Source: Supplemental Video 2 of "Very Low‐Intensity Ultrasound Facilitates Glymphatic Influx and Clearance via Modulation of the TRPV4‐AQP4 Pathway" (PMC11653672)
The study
The authors apply VLIUS (1 MHz, 5 min, no microbubbles) through the scalp of anaesthetised C57BL/6 mice and test its effect on the movement of fluid and dissolved substances into and out of the brain, and the part played by the channels TRPV4 and AQP4.

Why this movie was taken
It belongs to the clearance experiments. A fluorescent tracer (Alexa Fluor 555) was injected into the left striatum, and the deep cervical lymph nodes, where brain waste may finally drain, were imaged live. Left panel: control mouse; right panel: VLIUS-treated mouse. False colour shows tracer fluorescence intensity in arbitrary units (bar 0 to 4095: black/blue low, then green, yellow, red, white high). The printed clock runs from 60 to 190 min, taken as time after tracer injection. Frame interval and which image side is the injected side are not stated; no scale bar is visible. A mouse pointer and player bar are screen-recording artefacts.

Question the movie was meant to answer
How does tracer signal at the deep cervical lymph nodes change over time with and without VLIUS?

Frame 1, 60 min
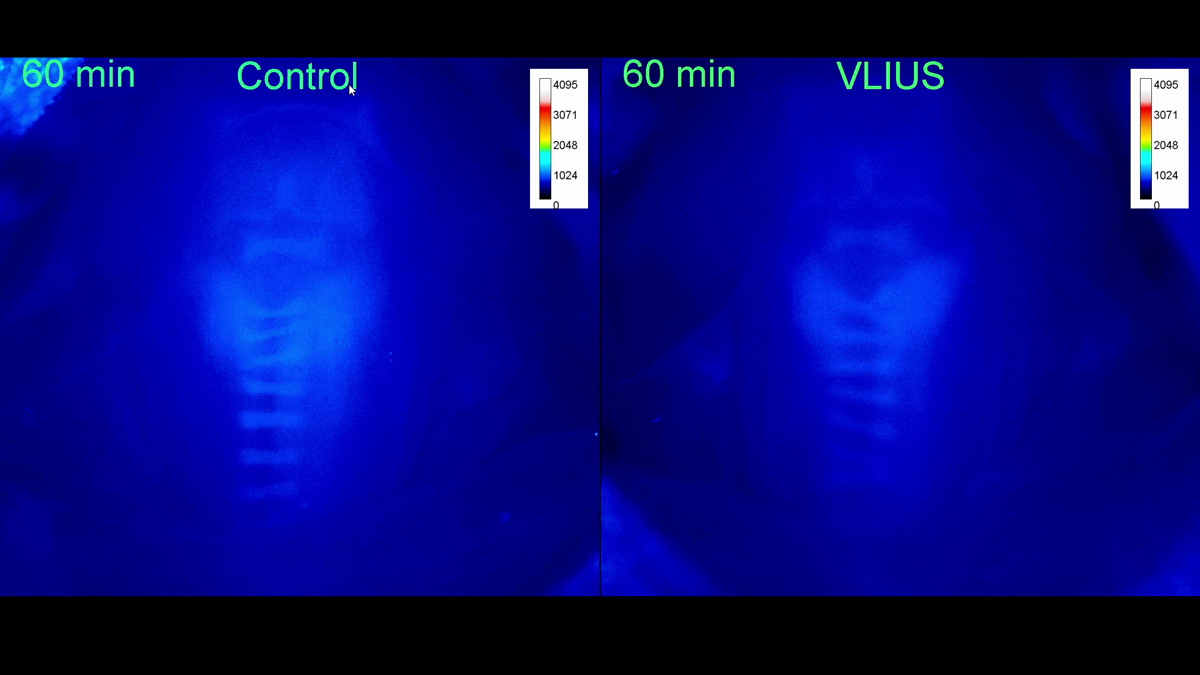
The deep cervical lymph nodes, small paired filters beside the trachea and beneath the neck muscles, are being watched as an outlet for brain fluid in two anaesthetised mice. From other work, cerebrospinal fluid enters brain tissue along periarterial spaces, helped by AQP4 on astrocyte endfeet, and mixes with interstitial fluid. Solutes then leave partly through skull-base, nasal and meningeal lymphatics, which in mice feed medial and lateral deep cervical vessels on the way to these nodes (PMC10808075), and so to blood. Tracer placed in the striatum must travel that route, so its arrival reports the whole chain, and the experiment asks whether VLIUS speeds it, perhaps through TRPV4 and AQP4.

At 60 min, neither mouse shows obvious nodal filling: the tissue flanking the midline stays near the bottom of the scale, with only a faint patch lateral to the trachea on one side of the VLIUS mouse that could be a node or background. Both animals have a stronger, diffuse midline glow with ladder-like bands, probably the larynx and tracheal rings; autofluorescence or tracer light from the skull base and spinal CSF could contribute. This glow is slightly stronger and more extensive in the control, so the VLIUS mouse does not start with a higher overall signal. Later rises are best judged against each animal's own baseline.

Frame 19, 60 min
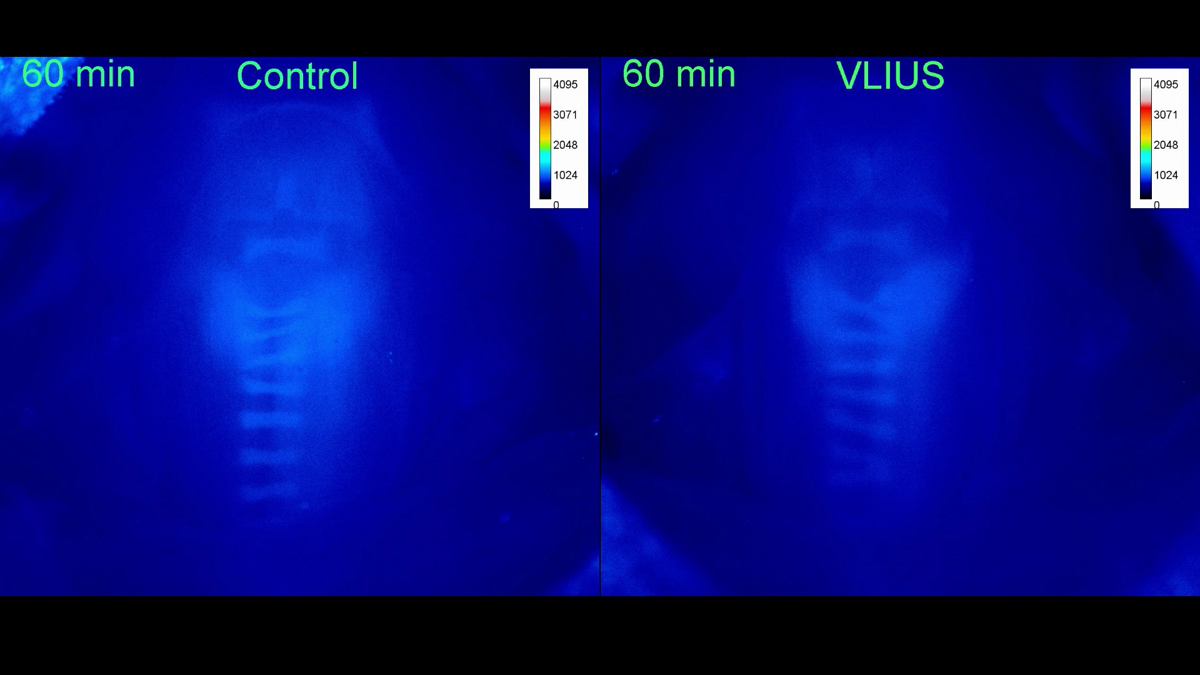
Neither mouse's deep cervical nodes have filled, but this stretch carries no new biology: both panels still show a held opening picture at 60 min. Tissue on both sides of the airway stays near the bottom of the scale, the faint lateral patch in the VLIUS mouse is identical, and the midline glow over the probable larynx and tracheal rings keeps its pattern and remains somewhat stronger in the control.

The slight change in the edges of that glow comes as the held picture starts to give way to the running recording, so it is neither breathing nor tracer arriving. Because no time has passed, the lack of change says nothing about how fast either brain is clearing tracer; it only fixes the starting picture for each animal.

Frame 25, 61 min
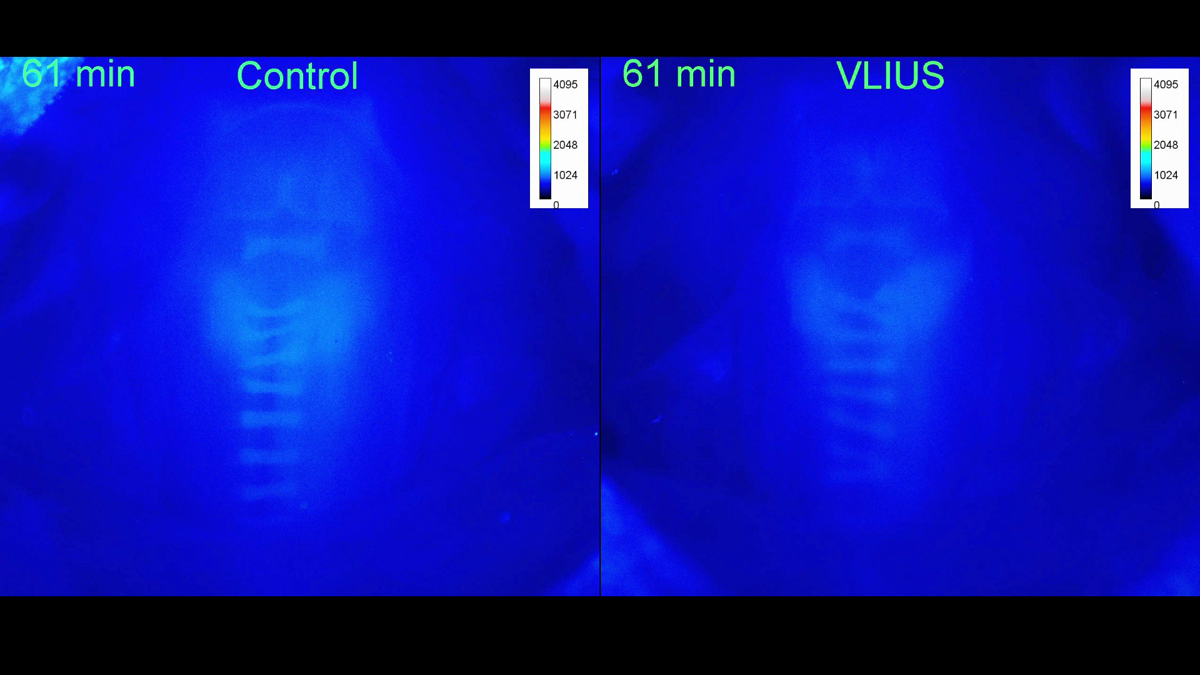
Neither mouse's deep cervical nodes show convincing filling by 61 min. Tissue across the whole neck reads about half as bright again in both animals, but the rise is a single abrupt step, first in the control and then in the VLIUS mouse, as each held opening picture gives way to the running recording, and the level is flat afterwards. It reaches muscle far from the airway as well as the tissue beside it. Lymph delivering tracer should instead brighten a node and its incoming vessels locally, and tracer returning through the blood would raise tissue gradually, so this is a display change rather than drainage.

The faint lateral patch in the VLIUS mouse rises only with its surroundings, so it gains no support as a draining node. The laryngeal and tracheal pattern keeps its shape, and the control remains somewhat brighter there. Drainage is therefore better judged by a node's contrast with neighbouring tissue than by overall brightness, and by that measure there is still no VLIUS effect.

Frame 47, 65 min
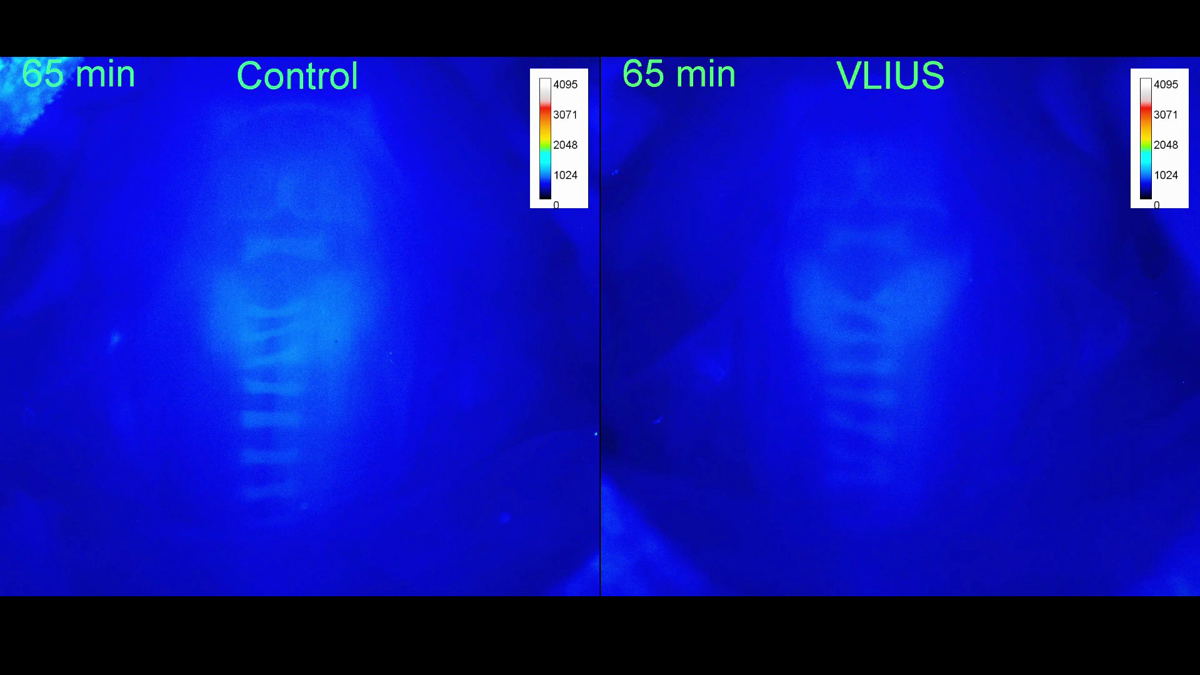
The control mouse now shows the first local change that could be lymph delivery: a small spot well lateral to the upper trachea, barely visible at 61 min, stands out from 62 min and roughly doubles its contrast with neighbouring tissue by 65 min. Tissue at the same level does not rise with it, so a general brightness shift does not explain it. Just caudal to the spot, a broader area starts a much weaker rise from about 64 min. Two sites gaining one after the other make a shifting glint from moist tissue less likely and suggest tracer collecting in a lymphatic and the node it feeds, though both are still low on the scale.

The VLIUS mouse shows no matching rise. Its faint lateral patch persists without gain over its surroundings, and its midline glow is level or slightly dimmer along with the rest of that neck, which argues against tracer build-up there. So far, nothing suggests earlier nodal arrival after VLIUS.

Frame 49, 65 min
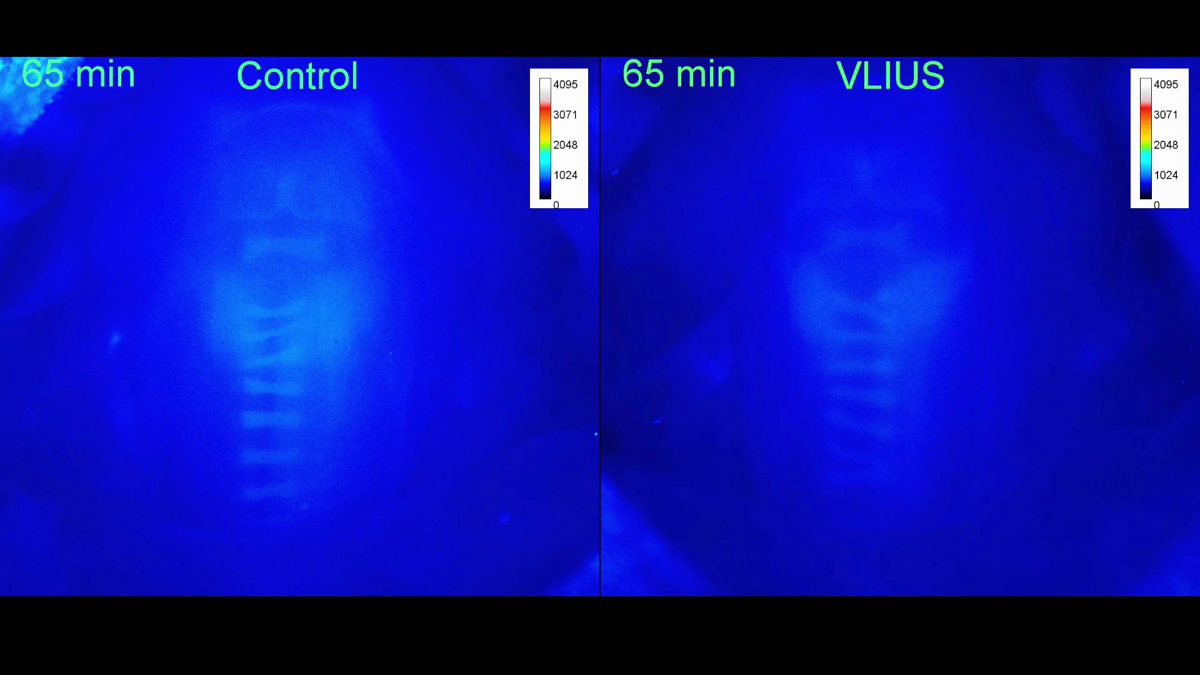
Neither mouse's deep cervical nodes gained clear tracer signal, but this interval lasts well under a minute. In the control, the small spot lateral to the trachea looks the same; it had been gaining only slowly from minute to minute, so a pause this short neither supports nor weakens lymph delivery.

In the VLIUS mouse, a very faint patch is slightly easier to make out in the lateral neck, on the opposite side of the airway from the patch noted earlier. Deep cervical nodes are paired, so a second node is possible. However, the whole neck in that animal became a few percent darker at the same moment and the faint band above the larynx softened, while the patch did not gain on its neighbours, so it stands out through a display flicker rather than newly arrived tracer. Both patches are sites to follow, and there is still no VLIUS effect on drainage to report.

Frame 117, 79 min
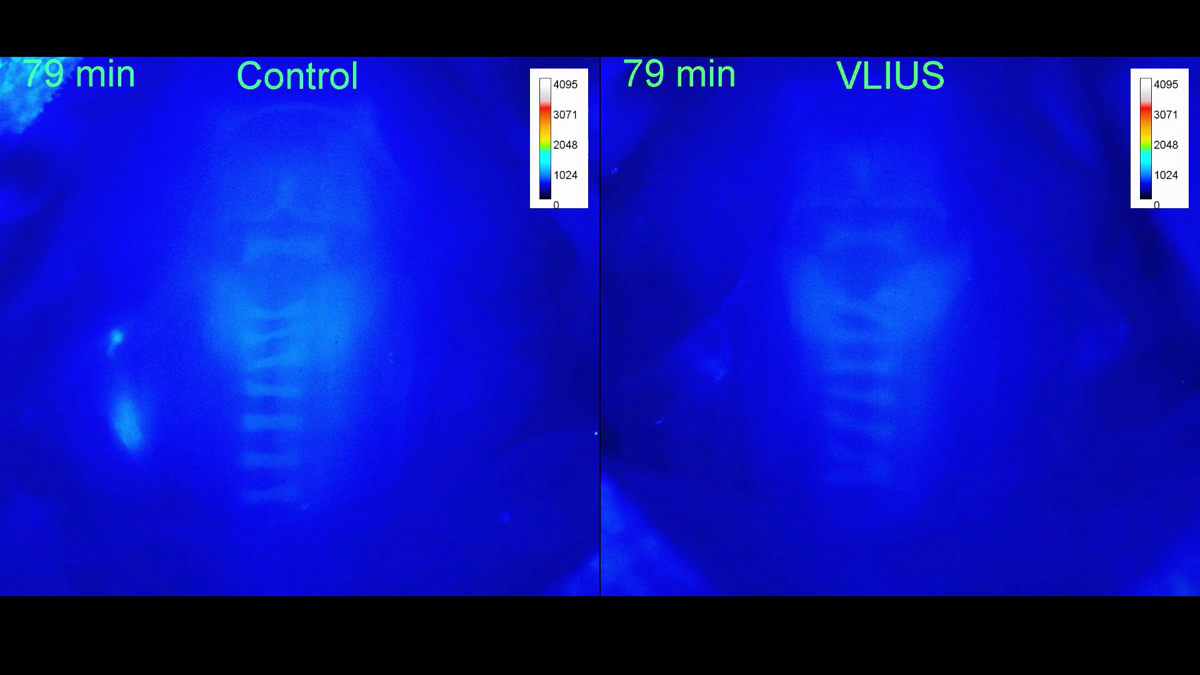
The control mouse is now delivering tracer to a deep cervical node. The spot lateral to its upper trachea gains a short tail pointing away from the head, peaks at about 75 min, then loses over a third of its contrast by 79 min. An elongated body just caudal to it, plain to the eye from 68 min, keeps brightening steadily with a fairly fixed outline. This head-to-chest order fits lymph passing through an incoming vessel, probably the spot and tail, into a node. A vessel that fades while its node still gains suggests that a richer first portion of tracer has moved through, and that the node is keeping part of it, probably because its sinuses slow lymph and its phagocytes can retain solutes. Sustained, ordered filling makes a surface glint unlikely.

Filling is one-sided, perhaps the side draining the injected striatum. The signal remains in the lower part of the scale.

The VLIUS mouse's lateral patches show no comparable rise, although a thin line on the head side of one of them begins to strengthen from about 75 min, so visible arrival is earlier in the control. With one animal each, injection or exposure differences could explain that.

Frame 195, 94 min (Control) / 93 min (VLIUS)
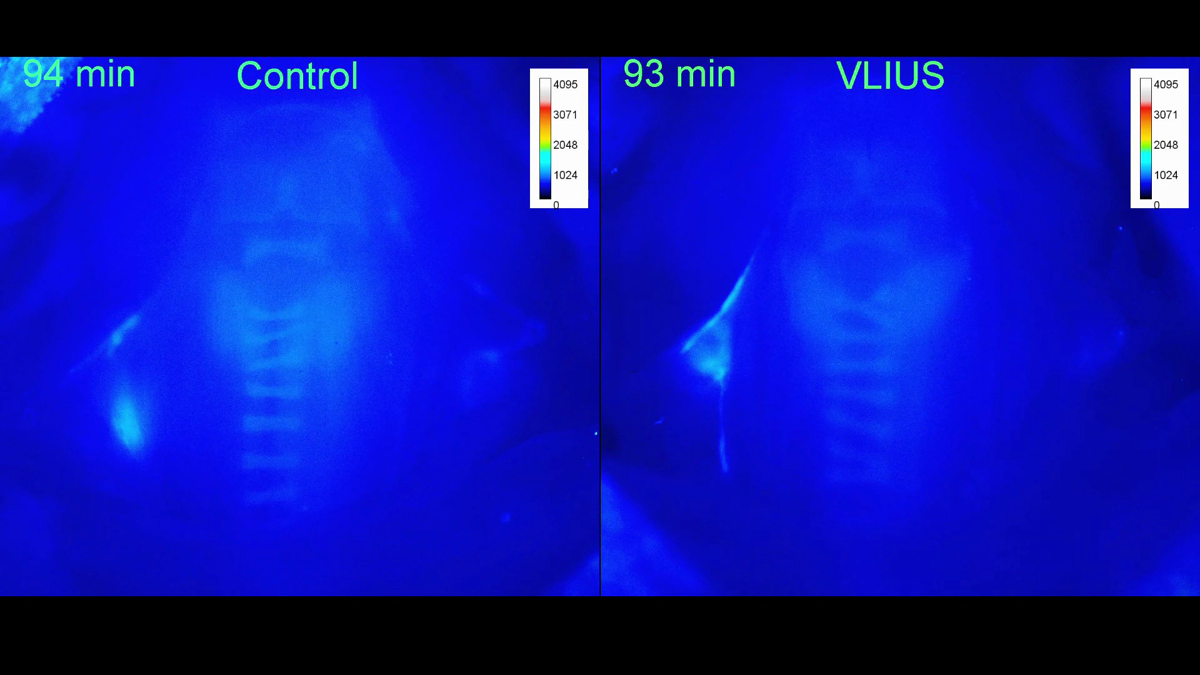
The VLIUS mouse's lymph now carries tracer into a deep cervical node and apparently out the other side. A thin vessel from the head side is clear by 81 min and brightens steadily. The lateral patch at its end, faintly visible since 60 min, fills into a triangular node, and from about 84-89 min a fine strand emerges caudally. This order fits afferent vessel, node, then efferent vessel, so that patch was a real draining site. The node's darker interior may reflect lymph running first through its sinuses rather than its packed lymphocytes.

The control node gains more slowly, at roughly a third of its earlier rate, though it has not stopped. The spot above it lengthens into an oblique vessel that runs past toward the side of the neck, with the short tail leaving it toward the node, so the spot is probably where a branch turns into that node. A looped strand and a fainter patch appear across the airway by 88-94 min, so drainage is no longer one-sided.

Tracer arrived later in the VLIUS mouse, but its node now rises about three times as fast as the control's. A stronger VLIUS effect is possible, though one mouse each cannot establish it.

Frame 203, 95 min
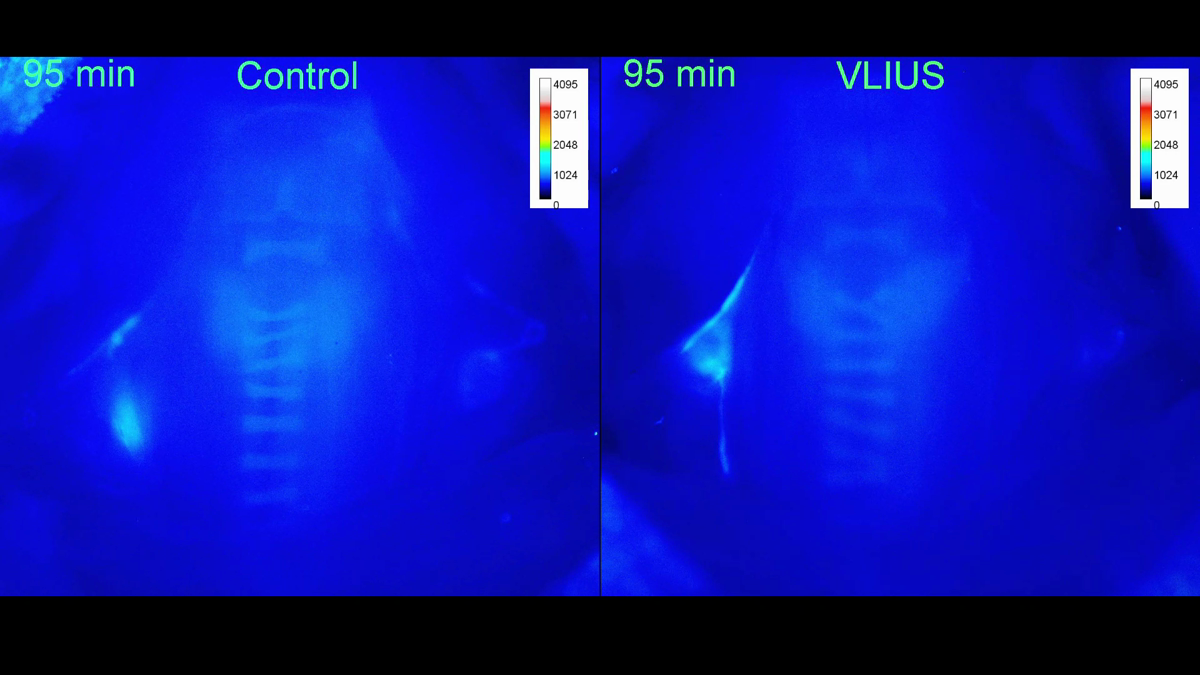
Both mice keep filling along the same routes, even over these one to two minutes. In the VLIUS mouse, the triangular node gains roughly 8 percent, as fast as at any time so far, and its incoming vessel and caudal strand also strengthen slightly, although a brief panel-wide dimming partly hides this from the eye. The strand's far end stays put, so it is probably where the vessel dips under muscle or narrows at a valve, rather than an advancing front of tracer.

Across the airway in the control, the weak patch now reads as a rounded body with a brighter edge, and it gains about 40 units over the interval while nearby tissue barely changes. That suits a second node filling first through the sinus beneath its capsule, which agrees with the small foci that marked its rim from about 90 min. The VLIUS mouse has a similar faint dot and patch on that side without a clear rise, so two-sided drainage there remains unproven. The interval is too short to judge a VLIUS effect.

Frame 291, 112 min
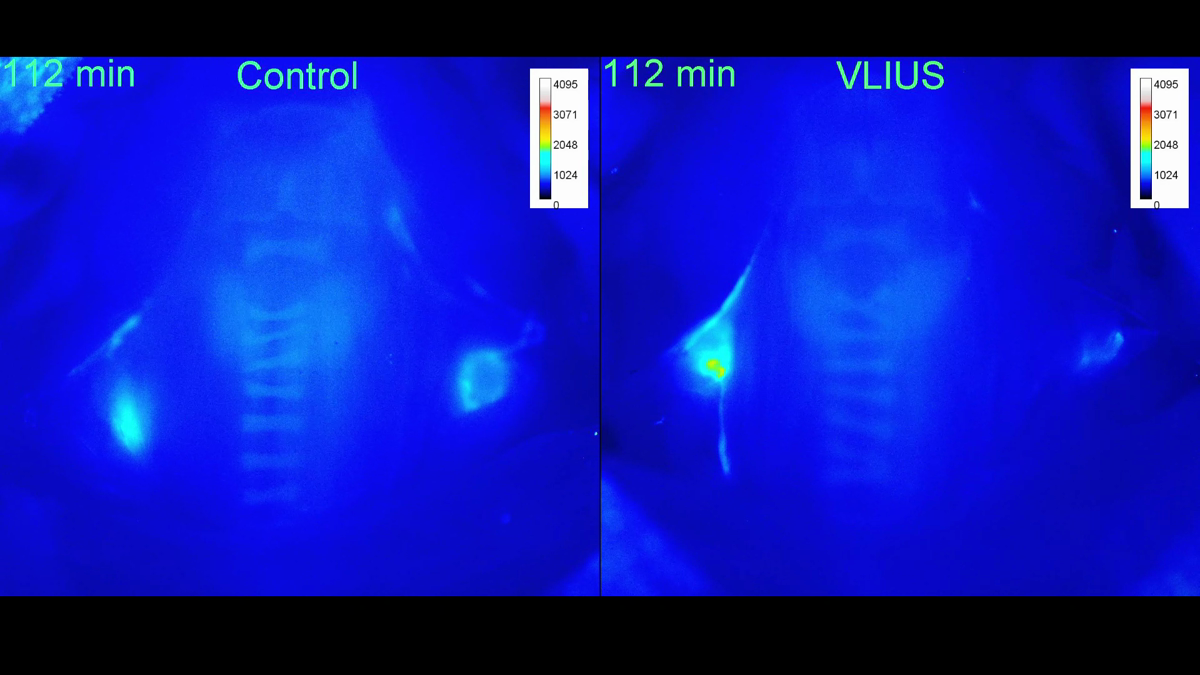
Both mice now drain tracer on both sides of the neck, and the nodes gain signal while their main visible vessels stay nearly steady after about 103 min. In the VLIUS mouse, the caudal end of the triangular node climbs fastest: small foci appear there by about 105 min and approach 2000 units by 112 min, the highest signal in either animal. They lie where the caudal strand leaves, so tracer is probably concentrating in medullary sinuses, where macrophages captured most tracer in mouse nodes draining skin (PMC9251010), although thicker or overlapping tissue could also look brighter. Across the airway, a hooked structure brightens from about 103-105 min, now supporting drainage there, perhaps through a curved vessel or node edge.

The control's rounded body brightens by more than half, keeping its rim brighter than its centre, as a second node filling from its capsule inward would. The looped vessel beside it meets the node's rim, so it is probably the incoming vessel, and it and a head-side strand strengthen. The first node also keeps filling, by about a quarter. VLIUS leads in peak signal, but summed over both sides the control's rise is still about a fifth larger.

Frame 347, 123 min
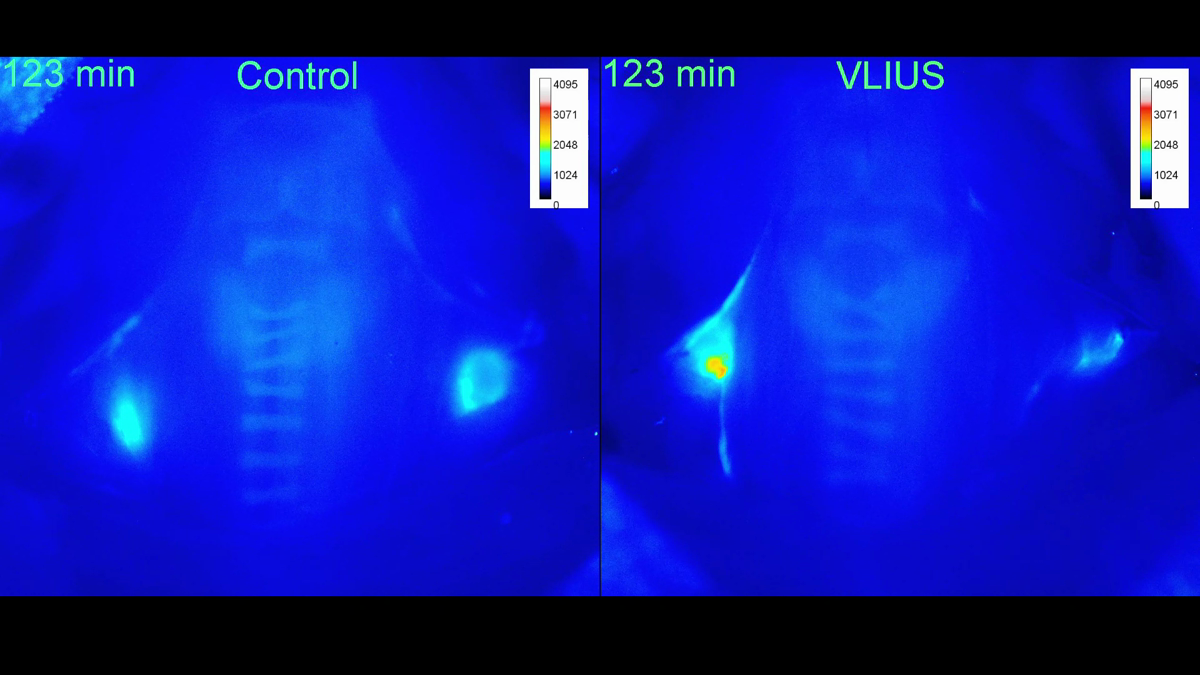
The VLIUS mouse now appears to pass tracer onward from its second drainage site. The hooked structure across the airway brightens and fills out, and a faint strand running caudally and toward the midline appears from about 114-116 min, strengthening through 121-123 min. Appearing after the hooked structure, on its chest-facing side, it fits an efferent vessel, so the structure is probably a node partly hidden by muscle. In the larger node, the focus near the exit climbs from about 2000 to roughly 2500 units while the vessels on either side stay nearly steady, which favours local retention or concentration over a surge of lymph.

The control's second node brightens in its centre as well as its rim, as if tracer is spreading from the subcapsular sinus into deeper sinuses. Its side loop and the oblique vessel above the first node look slightly fainter, so upstream supply may be easing while both nodes hold tracer. VLIUS still leads in peak signal, not clearly in total drainage.

